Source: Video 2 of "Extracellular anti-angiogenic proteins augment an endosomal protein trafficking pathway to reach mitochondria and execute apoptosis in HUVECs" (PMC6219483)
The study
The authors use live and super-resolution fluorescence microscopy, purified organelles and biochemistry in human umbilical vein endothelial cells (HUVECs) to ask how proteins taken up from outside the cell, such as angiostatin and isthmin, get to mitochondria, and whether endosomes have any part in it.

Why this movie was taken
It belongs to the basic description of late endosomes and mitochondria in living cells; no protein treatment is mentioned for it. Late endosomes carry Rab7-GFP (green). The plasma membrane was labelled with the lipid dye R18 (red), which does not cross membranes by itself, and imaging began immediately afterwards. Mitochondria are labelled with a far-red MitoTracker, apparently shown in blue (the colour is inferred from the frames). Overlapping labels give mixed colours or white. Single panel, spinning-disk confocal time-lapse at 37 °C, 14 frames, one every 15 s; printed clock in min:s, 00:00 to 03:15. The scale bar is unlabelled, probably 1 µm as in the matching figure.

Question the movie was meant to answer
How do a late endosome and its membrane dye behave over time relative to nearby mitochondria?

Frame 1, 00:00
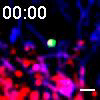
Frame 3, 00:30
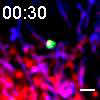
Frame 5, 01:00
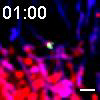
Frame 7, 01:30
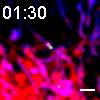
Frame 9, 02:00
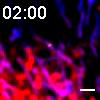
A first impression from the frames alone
The endosome starts with two domains that then overlap, and its MitoTracker signal is brighter than in the adjoining thread. Seen: from 00:00 to 00:30 R18 and MitoTracker are concentrated on the thread-facing side while the far side is mostly Rab7. By 00:45 all three overlap over most of the body, and by 01:30 Rab7 is weaker at the thread-facing end. At 00:00 the MitoTracker signal there exceeds that of the thread. Inference: the endosome may hold mitochondrial material (a mitochondria-derived vesicle or a pinched-off tip), so transfer could run from mitochondrion to endosome, opposite to the direction the movie was set up to test. A swollen mitochondrial tip capped by the endosome, or spectral bleed-through, would look similar.

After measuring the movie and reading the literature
Endosome overlaps bright dye on a mitochondrion
In one filmed late endosome in a blood-vessel cell, real mitochondrial dye lies mostly on the side facing a mitochondrion, but the movie cannot tell whether the dye is inside the endosome or in a mitochondrial end lying next to it.

The tests that would settle this come first because they cannot be run here: depth sections, outer-membrane and matrix markers, and single-label controls. Everything below is one endosome in one movie.

What is seen. In 3 of 3 opening frames the membrane dye and mitochondrial dye are stronger on the thread-facing side of the Rab7 body. Their centres are displaced by 0.4-1.9 pixels, about 0.03-0.13 um, below optical resolution. The domains do not steadily merge: the displacement nearly vanishes at frame 4, returns at frame 5 and again at frame 7. Movement between exposures or green misregistration could cause an offset this small.

The mitochondrial dye is brighter than the adjoining thread in 6 of 6 frames, by 2.0-2.6 times. This is real signal. The file stores colour at half resolution, but leakage measured on green bodies in the two-colour movies never exceeds 39 levels and a simulation gives 19-38, against 153-217. Puncta with only membrane dye have almost none, and the paper's separate MitoTracker panel shows a bulb there.

What it means is open. Mitochondrial dye stays at the site in 4 of 4 frames after Rab7 has gone, 2.2-2.75 times the upper thread. That favours a bright mitochondrial end overlapped by the endosome. Three measurements go against this. The distinct bulb flattens as Rab7 vanishes (site to lower thread 1.56 to 1.06 between frames 10 and 11). The body begins slightly off the thread axis. And my first argument, that the bright step never moves, was weaker under an unconstrained fit. I put the overlapped end at 45%, the authors' merging at 25%, mitochondrial material in the endosome at 15%, and dye effects at 12%.

One-sided overlap is common: in Video 1, 10 of 26 sampled body-frames (about 4 bodies) show it, with the bright half toward the nearest mitochondrion in 8 of 10. That is expected of neighbouring objects and does not indicate direction.

The source paper prints the event in Fig. 2e and a similar bulb in Fig. S2F, and describes endosome-to-mitochondrion transfer. Figs 3 and S3 do not show it. The nearest paper opened, PMC7616637, already films MitoTracker-positive vesicles passing from resting mitochondria to lysosomes. What remains is a caution: the mitochondrial dye overlaps the endosome from the first frame, so later overlap alone is not evidence of transfer either way.

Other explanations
1. Endosome merging or mixing with the mitochondrion (authors' reading): about 25%. For: bulb flattens as Rab7 and R18 go, far-red stays, body moves onto the thread axis. Against: far-red is there from frame 1; overlap cannot show fusion.
2. Mitochondrial material in or on the endosome (pinched-off tip or vesicle): about 15%. For: genuine far-red, off-axis at first, bulb lost when Rab7 is lost; such vesicles of about 0.5 um are known. Against: no pinching or departure seen; far-red stays on the line.
3. MitoTracker in endosomal lipid, or GFP bleed-through: about 12%. For: no single-label controls were found; peak G and B correlate at 0.75 over 14 frames. Against: R18-only puncta lack far-red; B/G differs across the body, 0.3-0.4 on the far side and 0.65-0.9 on the thread side in frames 1-4; far-red outlives Rab7.
4. Codec artefact as the source of far-red: about 3%; bounded at about 39 levels.
Separately, movement between sequential exposures or green misregistration could make the small domain offset; its loss at frame 4 and return at 5 fit this, and it cannot be excluded.

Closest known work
Nearest: PMC7616637 (passages opened): MitoTracker-positive, matrix- and outer-membrane-negative vesicles about 0.5 um across leave resting mitochondria into adjoining lysosomes, filmed live. Same direction as the reader's inference; differs in using lysosomes and having markers. Left as new: at most a Rab7 endosome in a HUVEC, unproven.
PMC6219483 (source; passages, Figs 2, 3, S2, S3 opened): same event, read as endosome merging into mitochondrion.
PMC5290275 (passages opened): whole mitochondria in Rab5 endosomes that mature to Rab7, after FCCP.
PMC10916030 (passages opened): RAB7 and mitochondria-derived vesicle delivery; ovarian cancer cells.
PMC7265236, PMC8076251 (abstract openings only): vesicle traffic with Tollip; endo-lysosome to mitochondrion sterol transfer.

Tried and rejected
Codec leakage and R18 bleed into far-red (R18-only puncta): too small. R/B misregistration: under 0.3 px. Steady convergence of domains: rejected, 2 of 4 later frames tested show the offset again clearly. My own 'far-red step fixed in 14 of 14 frames' argument: its window was built around the site; an unconstrained narrow-band fit weakens it, so it is no longer called decisive. Ratios to the upper thread are inflated late because that thread dims (87 to 53). Pixel correlations inside the body: not used, because of the codec. Printed figure grey levels: judged by eye only.

